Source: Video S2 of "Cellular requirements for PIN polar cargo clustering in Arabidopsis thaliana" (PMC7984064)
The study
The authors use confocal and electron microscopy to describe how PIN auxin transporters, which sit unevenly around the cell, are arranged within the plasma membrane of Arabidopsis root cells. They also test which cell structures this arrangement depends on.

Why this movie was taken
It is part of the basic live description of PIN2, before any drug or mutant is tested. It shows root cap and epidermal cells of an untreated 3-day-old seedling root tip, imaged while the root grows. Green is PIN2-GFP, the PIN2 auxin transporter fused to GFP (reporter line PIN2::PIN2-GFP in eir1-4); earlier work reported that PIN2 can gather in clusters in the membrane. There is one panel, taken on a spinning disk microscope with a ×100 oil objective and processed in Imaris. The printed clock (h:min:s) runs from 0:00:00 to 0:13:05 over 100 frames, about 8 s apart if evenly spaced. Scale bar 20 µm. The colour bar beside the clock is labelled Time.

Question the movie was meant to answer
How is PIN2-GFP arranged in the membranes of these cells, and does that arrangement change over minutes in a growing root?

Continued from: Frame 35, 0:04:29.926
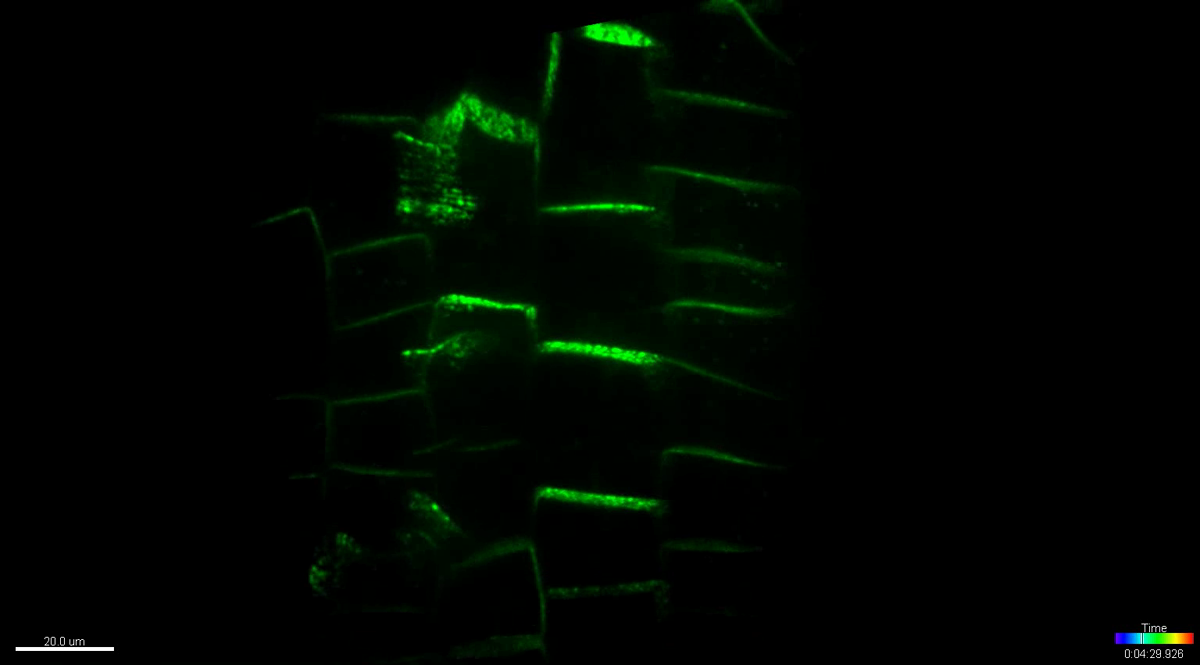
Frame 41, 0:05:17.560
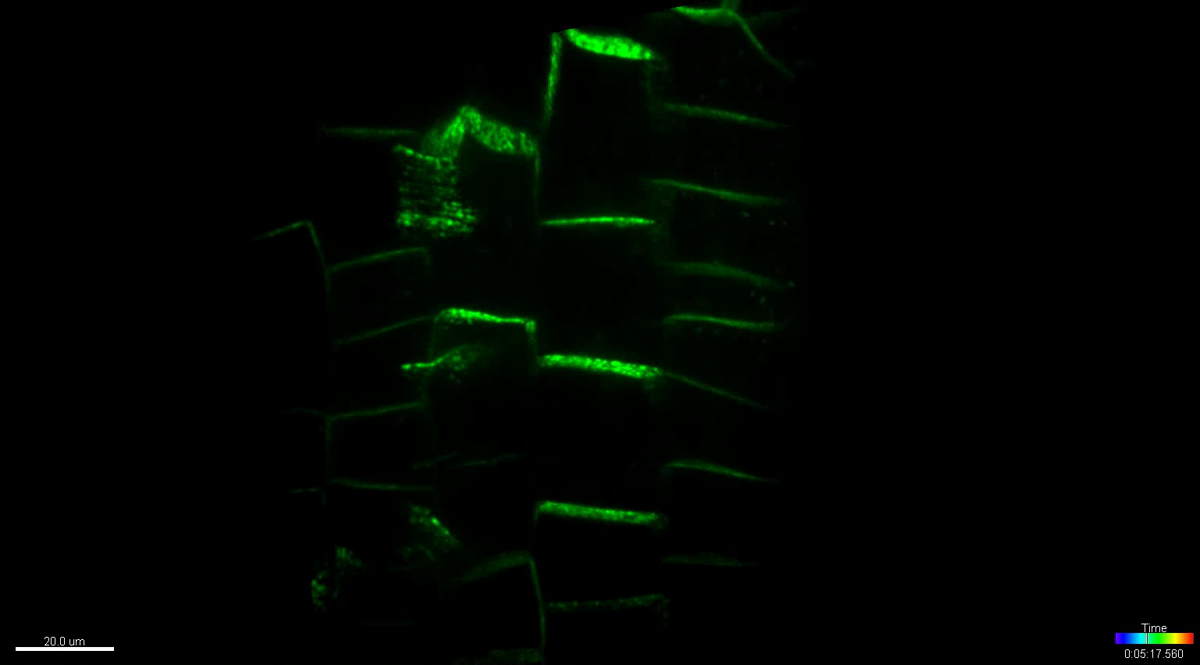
PIN2 keeps its polar, clustered arrangement while the root carries its cells about 2.8 µm further tipward in 48 s. That is still near 3.5 µm/min and about 19 µm in total. Loaded faces have moved apart by about 1.4% since the start, consistent with slow cell lengthening.

The peaked face beside the face-on cell shows PIN2 as a net of short strands with dim gaps, and its broad texture travels with the membrane. The side rows, corner spot and parallel beads also persist. Cluster organisation thus differs between membrane regions, yet each pattern lasts far longer than the rearrangements of the internal dots. This fits local confinement, although molecular exchange within clusters remains invisible.

The cap-edge patch, several faint membranes and even a strongly loaded face dim. How soon a membrane fades depends mainly on how bright it was to begin with: faint faces toward the tip and toward the shoot decline similarly, while the brightest ones only now drop below the display limit. Steady bleaching is therefore likelier than a tilt out of focus or regional PIN2 loss. The few outer-file dots still shift between frames, with no resolved delivery to the membrane.

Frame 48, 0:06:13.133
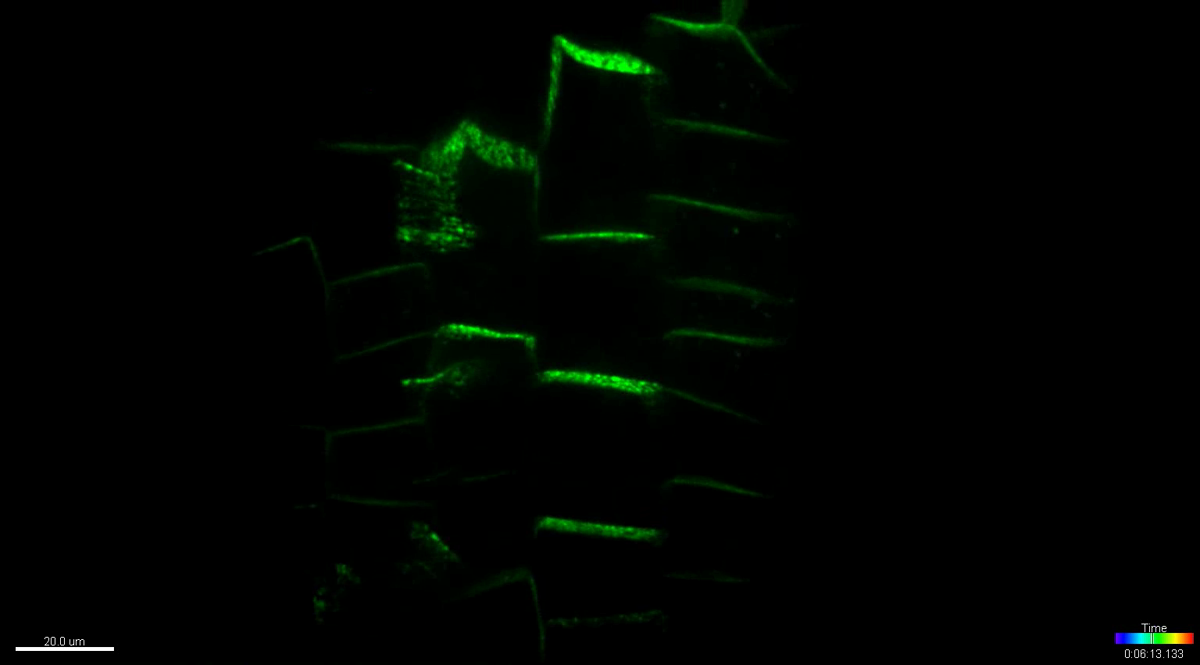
PIN2 still holds its polar, clustered arrangement while the root carries its cells about 3.2 µm further tipward in 56 s, close to 3.4 µm/min and roughly 23 µm in total. Loaded faces continue to separate by about 0.25% per minute, so local expansion is small beside the advance but does not stop.

Growth has now brought the shootward corner of a central-file cell fully into view. PIN2 runs continuously from its strongly loaded transverse face around this corner and fades tipward along the side wall. This strengthens the reading that the loaded membrane is the shootward face of the cell below, with polarity grading into the side rather than stopping sharply.

The face-on rows, netted face and parallel beads persist, again favouring local confinement. Membranes dim further without losing their pattern, as expected from continued bleaching. The few outer-file dots appear in new positions, consistent with mobile endosomes, but individual paths cannot be followed.

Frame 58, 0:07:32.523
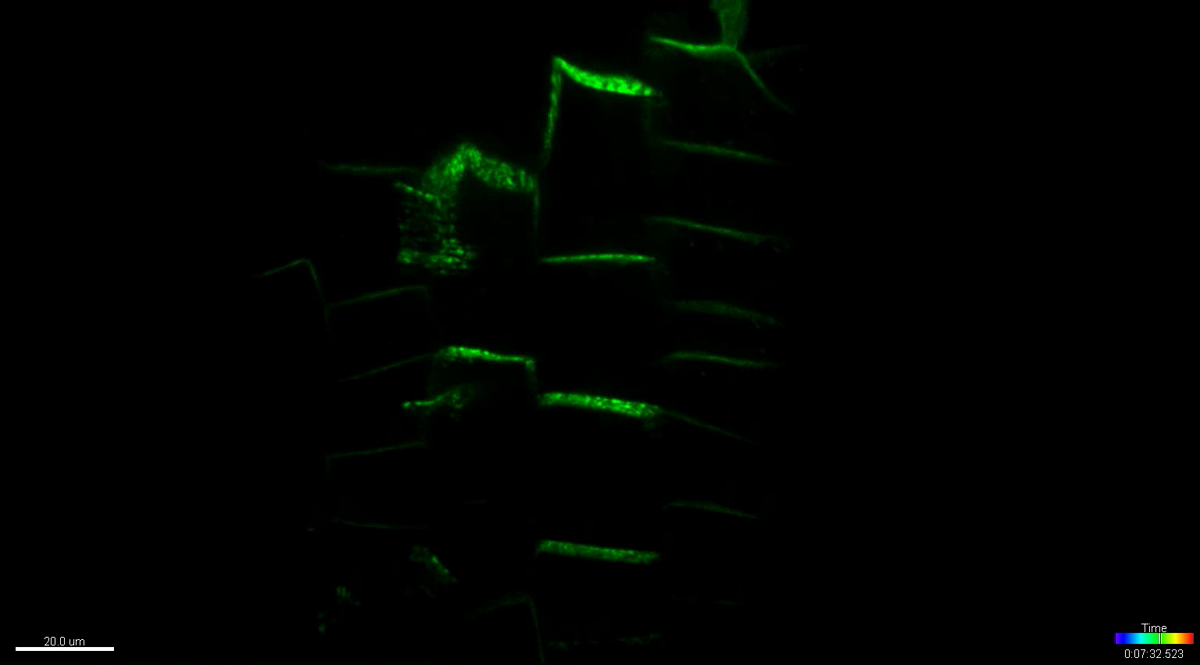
PIN2 keeps its polar, clustered pattern as growth carries the root cells about 4.6 µm further tipward in 79 s. That is again near 3.5 µm/min, or roughly 27 µm in total. Successive loaded faces are now about 2% farther apart than at the start, so the cells in view probably lengthen a little while they ride forward.

The dense rows in the face-on cell, the netted face beside it and the parallel beads in the central file have now outlasted several minutes of steady displacement and slight stretching. The fully exposed shootward face of the central file also keeps a coarse, gapped texture. Clusters therefore seem confined relative to the cell surface and move with it, probably through limited diffusion or wall attachment. In other work, PIN2 spreads relatively slowly within the membrane (PMC8112251) and is replaced by new protein at only about 11% per hour (PMC3630207), so persistence here does not exclude recycling.

The finer face-on rows and other faint membranes dim, probably through bleaching. The few remaining outer-file dots are faint and still change position, but can no longer be followed.

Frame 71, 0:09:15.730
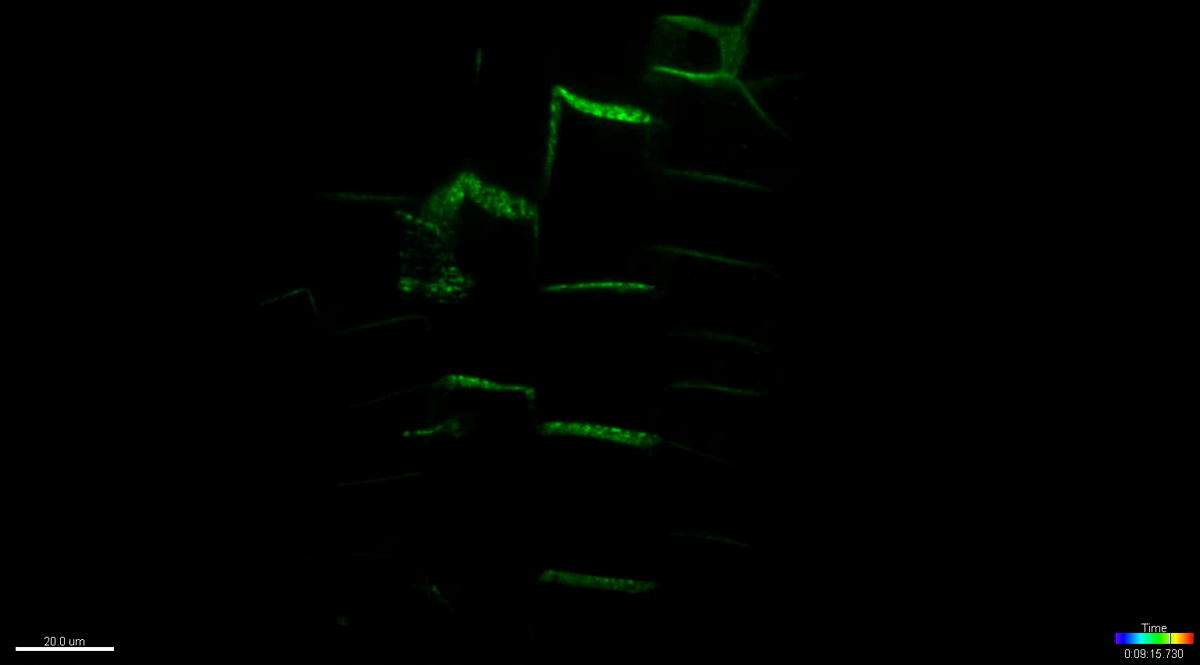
PIN2 keeps its polar, clustered arrangement as growth carries the cells about 6 µm further tipward in 103 s, near 3.4 µm/min and roughly 33 µm in total. Loaded faces still draw apart, by roughly 0.2% per minute.

Growth brings a short cell, about 10 µm long, fully into view at the shootward edge of the file beside the central one. PIN2 marks both its transverse boundaries, as it does in other cells, since the tipward boundary includes the shootward face of the next cell. What sets this cell apart is a broad, hazy side. That side may be a tilted membrane seen partly face-on, or this cell may distribute PIN2 differently; this view cannot decide.

The peaked face keeps its netted strands and the exposed central-file face its coarse gaps, while the dense face-on rows remain recognisable as a group. PIN2 organisation therefore still outlasts steady displacement, as local confinement would predict. Dimming now reaches more membranes, including some loaded faces, without PIN2 spreading to the side walls: along the exposed central-file cell, side and shootward face fade in step. This favours bleaching over loss of polarity.

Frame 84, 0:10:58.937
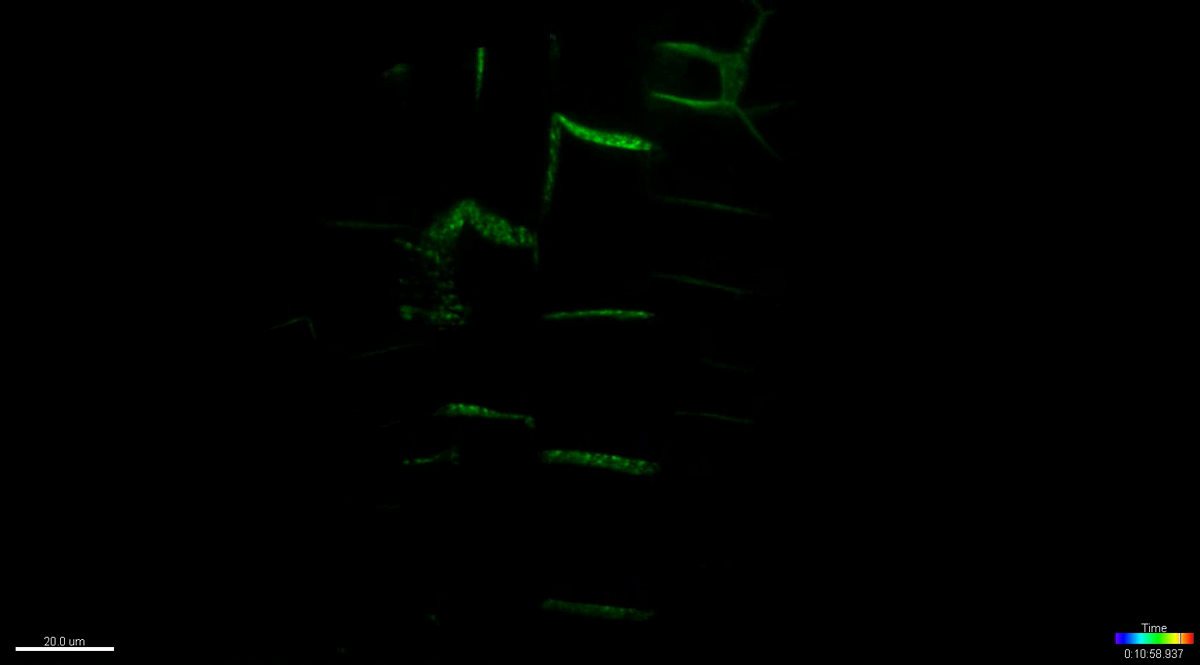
PIN2 stays clustered and polar as growth carries the cells about 5.7 µm further tipward in 103 s, near 3.3 µm/min and roughly 39 µm in total. Loaded faces still separate by about 0.2% per minute.

The short cell at the shootward edge keeps its hazy side as it advances. This is therefore a lasting pattern, not a brief redistribution, though membrane tilt and real differences in polarity remain equally open. In the file of the netted face, a longitudinal membrane farther shootward lengthens and its brightest part brightens within tens of seconds while other faces dim. Its tipward end advances at the tissue's pace, and each stretch brightens only as it crosses the edge of view, so existing membrane, more strongly loaded farther shootward, is being carried in. New PIN2 delivery is not needed to explain it.

The netted strands and dense face-on group persist, consistent with confinement at the cell surface. Several netted strands can still be recognised one by one, but the finer rows are now too dim to compare cluster by cluster.

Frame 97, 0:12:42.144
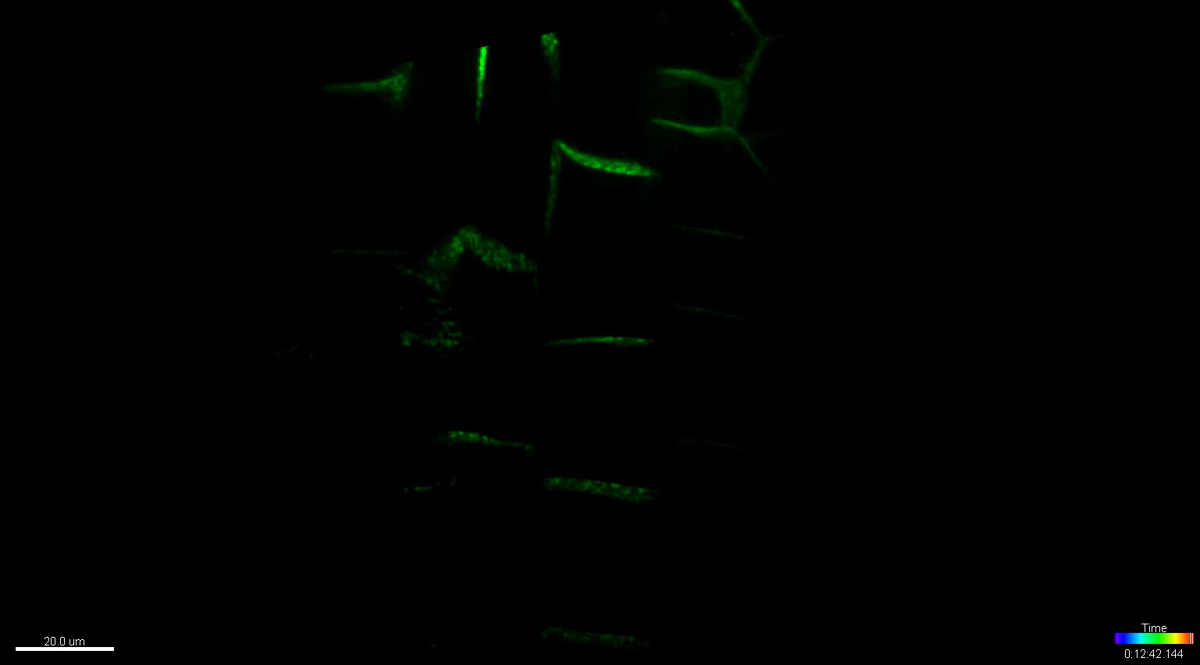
PIN2 keeps its polar, clustered arrangement as growth carries the cells about 5.5 µm further tipward in 103 s. That is just over 3 µm/min and roughly 44 µm in total, and the loaded faces still part by nearly 0.2% per minute, about 3% since the start.

In the file beyond the face-on cell, a transverse membrane with a flared corner comes into view, where PIN2 spreads onto the adjoining sides. It enters across the edge of view, starting from the corner patch already present, so growth reveals existing membrane. The longitudinal membrane noted earlier grows longer at the tissue's pace, and its newly entering stretches are brighter than the first ones, while stretches already in view hold or fade. Both changes are carriage into view of membrane with more PIN2 signal.

The netted face and the dense face-on group remain recognisable, though dim. Over nearly 13 minutes PIN2's polarity and coarse cluster pattern thus outlast sustained growth, which favours local confinement. Fading prevents following most individual clusters throughout, and molecular exchange within them remains untested.

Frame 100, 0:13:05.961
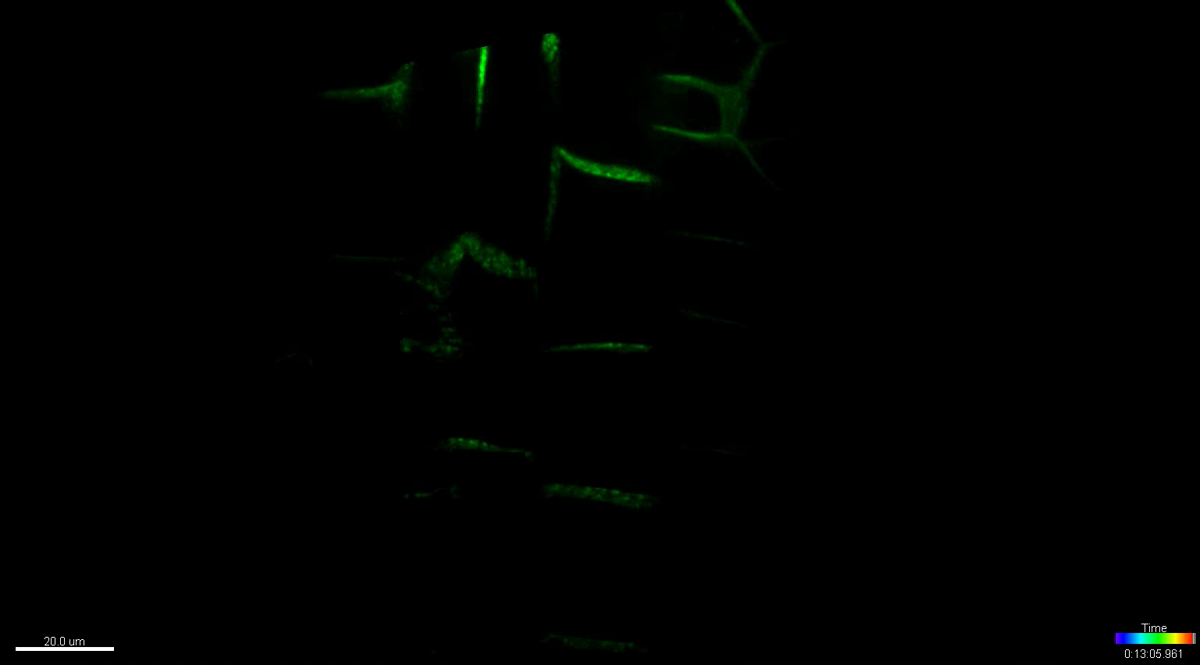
The root carries its cells about 1.3 µm further tipward in 24 s, near 3.2 µm/min and roughly 45 µm over the whole movie, while PIN2 keeps its polar, clustered arrangement. The stretch expected in 24 s is too small to resolve, but loaded faces have moved about 3% apart since the start.

The longitudinal membrane's tipward end advances with the tissue while its shootward end stays put, in line with the cut ends of neighbouring membranes. That line is probably the oblique edge of the recorded area, so the membrane lengthens only by entering view. A faint transverse membrane seems to be joining it there.

The netted strands, the dense face-on group and the central file's beaded faces persist without PIN2 spreading sideways. Over 13 minutes, then, PIN2's coarse arrangement stays stable within cells that move forward and probably lengthen slightly. Confinement by wall contacts, limited diffusion or clustering itself would all fit. The movie cannot separate these, nor measure recycling or exchange of individual molecules, which would need photobleaching or single-particle tracking.

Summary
Epidermal and root cap cells at this root tip concentrate the auxin exporter PIN2 on one transverse face, probably the shootward one. In other work, this sends auxin from the tip back toward the elongation zone. From 0:00:00, PIN2 loads transverse faces strongly, fades down side walls, and resolves into clusters where membrane lies face-on.

The cells move tipward almost as a block, about 45 µm by 0:13:05, slowing steadily from about 3.9 to 3.2 µm/min. Cells elongating outside the field probably push them, though seedling drift could contribute. Tipward faces move slightly faster than shootward ones, so the tissue in view also lengthens by about 3%. Polarity and coarse cluster groups travel with the cells. From 0:01:35, growth brings further loaded faces into view, including a netted, peaked face and later a coarse-textured one (complete by 0:06:13). Faint internal dots, probably endosomes, rearrange within seconds, growing few and faint by about 0:07:32. The signal dims steadily, by about 3% every 8 s at first, and faint membranes disappear first wherever they lie. This fits bleaching better than defocus or PIN2 redistribution, because PIN2 does not spread to side walls.

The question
Partly answered. PIN2-GFP is polar and clustered: 0:00:00 shows loaded transverse faces and face-on clusters in rows, 0:03:50 shows the netted face, and from 0:03:50 a band that had looked continuous while at the display limit resolves into beads. Comparing 0:01:35, 0:03:50 and 0:07:32 shows that polarity and cluster groups persist for minutes during growth; the netted face and some of its single strands last to 0:13:05. In the face-on cell, the cluster pattern still correlates with its starting pattern at 0.8 by 0:03:50 and above 0.4 at the end, where misaligned patterns give 0.2 or less. This clearly excludes large-scale rearrangement in the brighter cells.

The movie does not show whether most individual clusters persist for 13 minutes, because fading and real exchange would both weaken the match. Nor does it reveal molecular exchange, recycling or what confines PIN2. Small changes, such as the forked patch opening, could be real or focal.

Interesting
1. The face-on cell aligns PIN2 clusters in rows across its file (0:00:00 to 0:07:32). Microtubules or wall fibrils may guide them. The rows are clear in this one cell; the cause is a guess. Test: co-image microtubules and cellulose, then disrupt each separately.

2. A short outer-file cell carries PIN2 along a broad, hazy side as well as at its transverse boundaries (from 0:09:15, still present at 0:13:05). Its polarity may differ with cell identity or recent division, or a tilted membrane may mislead. The pattern's persistence is fairly certain; altered polarity is not. Test: z-stacks with a membrane marker and lineage tracking.

3. The tissue stretches along the root axis while its width hardly changes, at nearly 0.3% per minute early and just under 0.2% per minute late, or about 3% between 0:00:00 and 0:13:05. PIN2 clusters thus seem to persist while their cells expand. Rates of 11-17% per hour lie between those measured in other roots 150 and 300 µm from the quiescent centre (8.6% and 26% per hour, PMC10671601). The separation is certain; growth is the likeliest cause, though a curved surface turning toward the viewer could contribute. The accompanying slowing may be natural or a response to imaging light. Test: three-dimensional tracking of wall junctions at lower light dose, with photobleaching of the same faces.

